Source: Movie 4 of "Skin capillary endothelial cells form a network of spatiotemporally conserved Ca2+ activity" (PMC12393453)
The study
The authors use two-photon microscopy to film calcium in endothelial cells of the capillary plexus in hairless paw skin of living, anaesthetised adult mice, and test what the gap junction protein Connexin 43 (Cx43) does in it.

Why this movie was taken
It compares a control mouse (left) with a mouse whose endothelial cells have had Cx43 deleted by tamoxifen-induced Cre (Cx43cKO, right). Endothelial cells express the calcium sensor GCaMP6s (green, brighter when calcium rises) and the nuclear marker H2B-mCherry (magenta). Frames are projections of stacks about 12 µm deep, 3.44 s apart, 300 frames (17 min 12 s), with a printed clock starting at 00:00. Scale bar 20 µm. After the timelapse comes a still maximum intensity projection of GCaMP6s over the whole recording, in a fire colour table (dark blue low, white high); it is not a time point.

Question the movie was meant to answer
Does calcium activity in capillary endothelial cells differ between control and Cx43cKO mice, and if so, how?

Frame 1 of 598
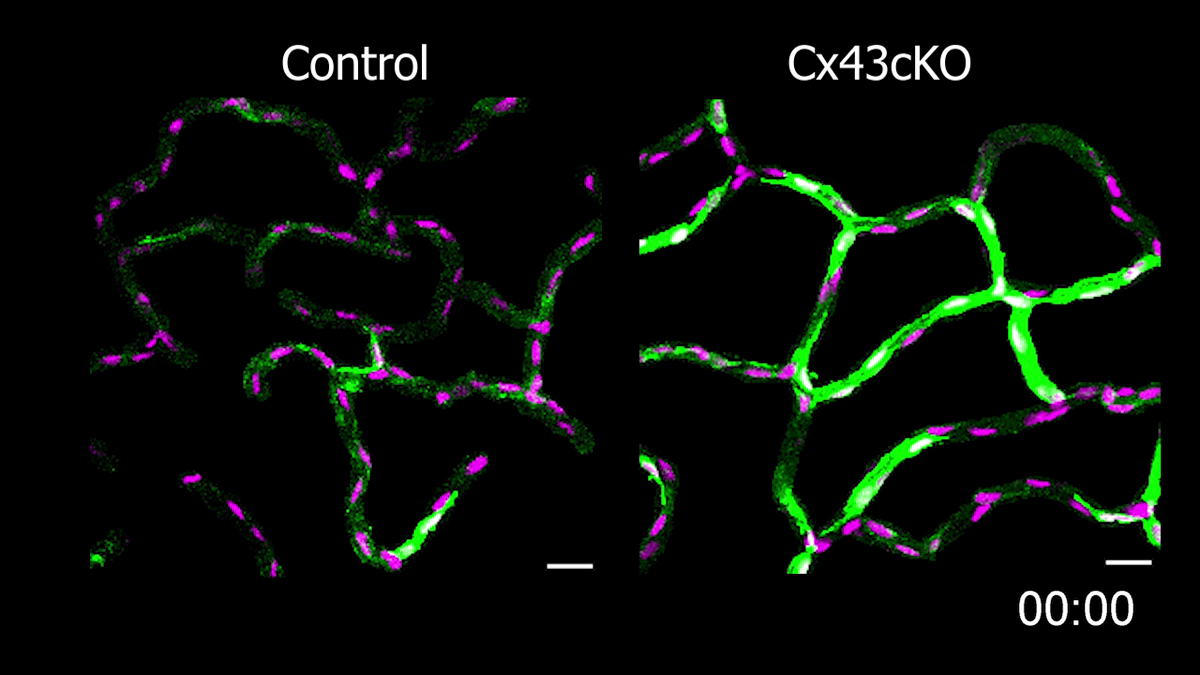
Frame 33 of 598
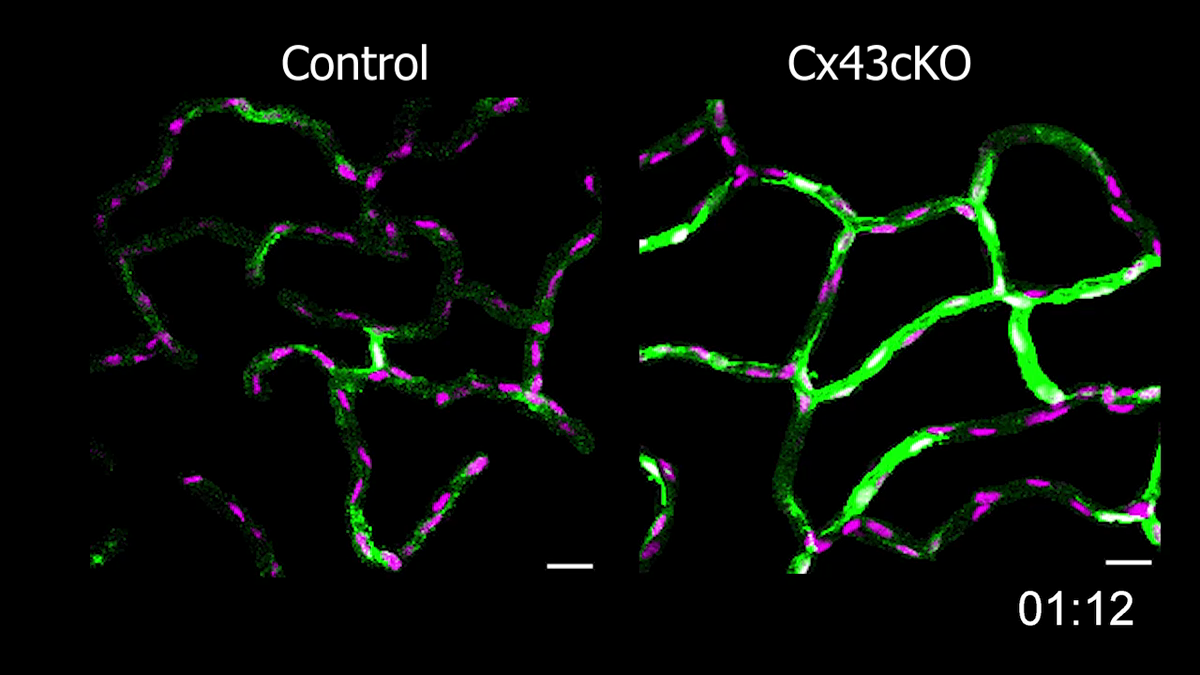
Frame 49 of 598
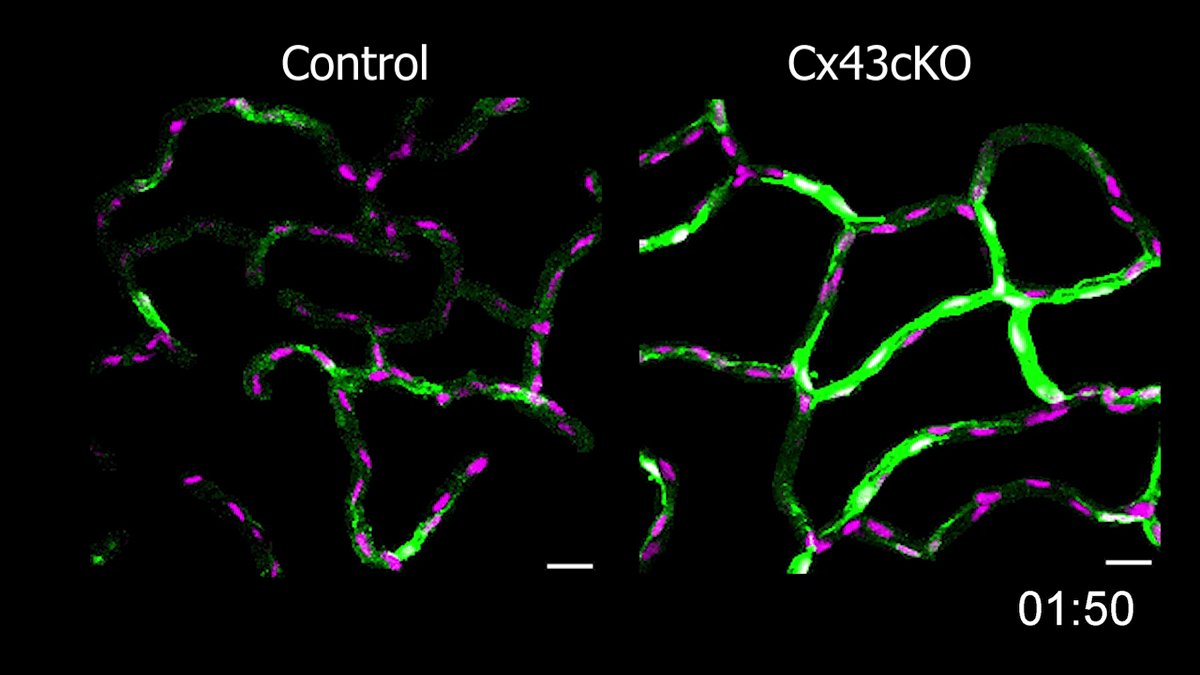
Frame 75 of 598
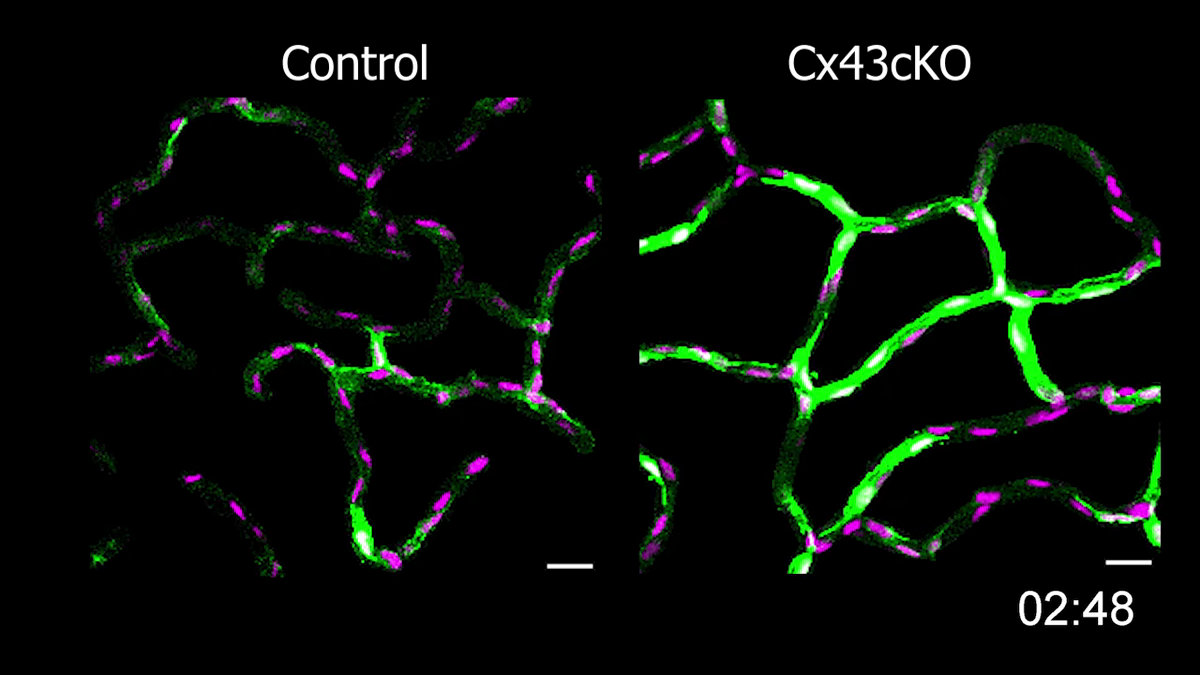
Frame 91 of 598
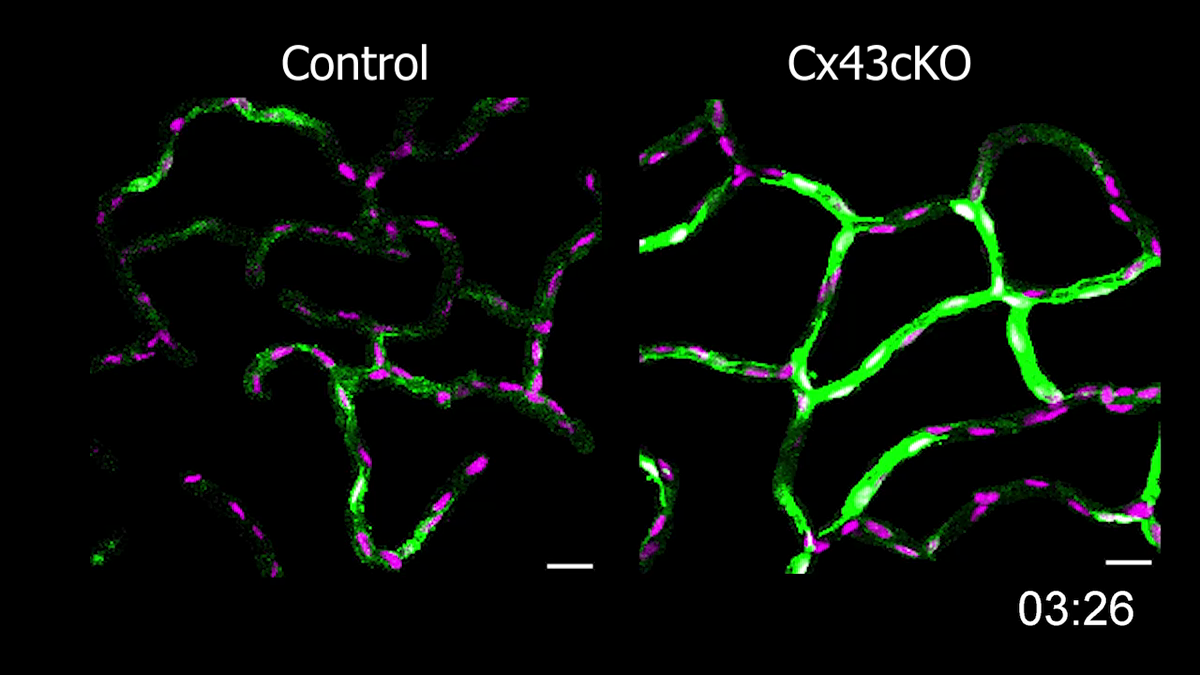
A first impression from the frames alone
Three stable calcium states lie side by side in the knockout. Seen: persistently bright, pulsing and mostly quiet cells adjoin one another, and each broadly keeps its class from 00:00 to 17:05. Not explained by the background: uniform loss of Cx43 would not by itself predict sharp, lasting borders. Inference: recombination may be mosaic, or Cx43 loss may push only cells with certain channels, flow or pericyte contact into a latched high-calcium state.

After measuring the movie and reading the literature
Some knockout capillary cells stay high in calcium
In one filmed region of mouse skin lacking connexin 43, about 21 of 81 capillary cells stayed high in calcium signal for the whole 17 minutes beside pulsing and nearly quiet cells, but three separate stable states are not shown and the paper already reports this mixture.

What the movie cannot settle comes first. Cx43 protein, pericytes, flow and sensor maximum were not measured in these cells, and the bright cells are clipped. Why neighbouring cells differ is untested, and three stable states are not shown.

What is seen is simpler. In the one knockout region of Movie 4, 21 of 81 segmented cells stayed bright in the first third and all 21 did so in the last third; none of 55 control cells met that threshold. The excess holds at four thresholds, 17 to 30 of 83 against 0 of 54. A junction cell pulsed about 25 times in 17 minutes, and the stretch below the left junction had no clear event.

The rest of the claim weakens under test. The 'quiet' loop has events, and cells move between quiet and pulsing. Brightness runs as a broad range: three groups fit here but in none of four other untreated knockout panels. Clipping affects 56% of pixels in the persistent cells. Cells also keep their brightness order in the control, where order partly follows mCherry (rho 0.49), so depth or expression may contribute. In the knockout it does not (rho -0.05), so those factors do not easily explain the persistent cells.

Two arguments I first used did not survive. Apparent conversion by day 14 (18 of 39) vanished after correcting for a doubled floor (0 of 39), a correction that might also erase real calcium. Loss after nifedipine fell from 11 of 11 to 7 of 11, with 3 or 4 of 8 lost after DMSO. Clustering of persistent cells is common but depends on threshold.

Mosaic deletion, the first reader's leading guess, is unlikely: Fig S3A-ii plots almost no Cx43 transcript in sorted knockout endothelium, though this is a bulk measure. The other guess, that Cx43 loss acts through local conditions such as pericytes or flow, stays open. The authors favour L-type channels on neighbouring cells, and aSMA-RFP pericytes are patchy in other mice.

The source paper already reports the finding with more mice. It shows inactive, few-event and many-event cells (Fig 1A), counts persistent cells (19.3% of active cells against 0.324%), maps them over two weeks (Fig 2), shows their clusters (Fig S3) and draws a mixed network (Fig 5). The observation is real in part, overstated as three states, and in print. Only the discreteness check is added.

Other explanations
1. Mosaic Cx43 deletion, about 0.12. For: no per-cell Cx43 stain found; reporters need not match loss of floxed gene (PMC11149487, abstract). Against: Fig S3A-ii shows Cx43 transcript near zero in cKO endothelium, from CD31-sorted cells. That is a bulk measure; a few escaping cells or lingering protein remain possible, but roughly three quarters of cells being non-persistent is hard to explain this way.

2. Sensor expression, depth or focus, about 0.15 as main cause. For: control GCaMP follows mCherry, rho 0.49. Against: Movie 4 cKO rho -0.05; the other three untreated cKO panels -0.06 to 0.25 and Day 14 -0.01. mCherry is an imperfect proxy.

3. Display clipping making the top group look separate, about 0.6 for the separation, about 0.1 for the group's existence. For: 56% clipped and gain test. Against: persistent cells occur in less clipped panels and in the paper's counts.

4. Three true latched states, about 0.05. For: 21/21 retained, 3-component fit here. Against: 0/4 other panels, leaky lower classes.

5. Flow selecting cells, about 0.15. Vessel flow is higher in cKO (Fig 4D), but Fig 4C shows no link between events and flow change in control; no per-cell test in cKO.

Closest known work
PMC12393453 (opened; nearest, same finding): coexisting inactive, active and persistent cells with lasting status. Left as new: only the check that one region's three levels do not recur and that its top group is clipped.
PMC13320711 (keyword passages opened): final version, same.
PMC10140546 (keyword passages opened): Cx43 loss in epidermis makes calcium neighbourhoods more restricted, repeated and longer; different tissue, 17-minute plateau not seen in passages read.
PMC4836367 (keyword passages opened): arterial endothelial cells cluster by acetylcholine sensitivity; ex vivo, agonist-driven, no Cx43 deletion.
PMC5154372 (abstract only): bistable VWF mosaic in capillaries; not calcium.
PMC11149487 (abstract only): reporter and gene loss may not match.

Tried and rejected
- Three discrete levels: 1 of 5 untreated cKO panels, the clipped one.
- 'Cells convert to persistent by day 14', used in my first report: raw 18 of 39, but the floor of the dimmest third also rose 42 to 79, and after dividing by that change it was 0 of 39, with 0 of 4 retained. mCherry fell (ratio 0.87). This division may also remove a real calcium rise, so the movie cannot decide. Withdrawn as evidence.
- 'Nifedipine removes persistence, so it is calcium': raw 11 of 11 lost, but mCherry fell too (0.84); floor-normalised, 7 of 11 lost and 4 kept. DMSO alone lost 4 of 8 raw, 3 of 8 normalised. The movie is only weak support; the paper's multi-mouse figures are better.
- 'Nifedipine keeps ranking' (rho 0.86) is no more than DMSO (0.79).
- Control Day 14 matching: 18 cells, rho 0.22, too poor to use or against long stability.
- First segmentation counted clock digits as cells; two 'central' ROIs missed the bright core (means 46, 139) and were replaced by the right downward segment (216, range 205-230, 75% clipped).

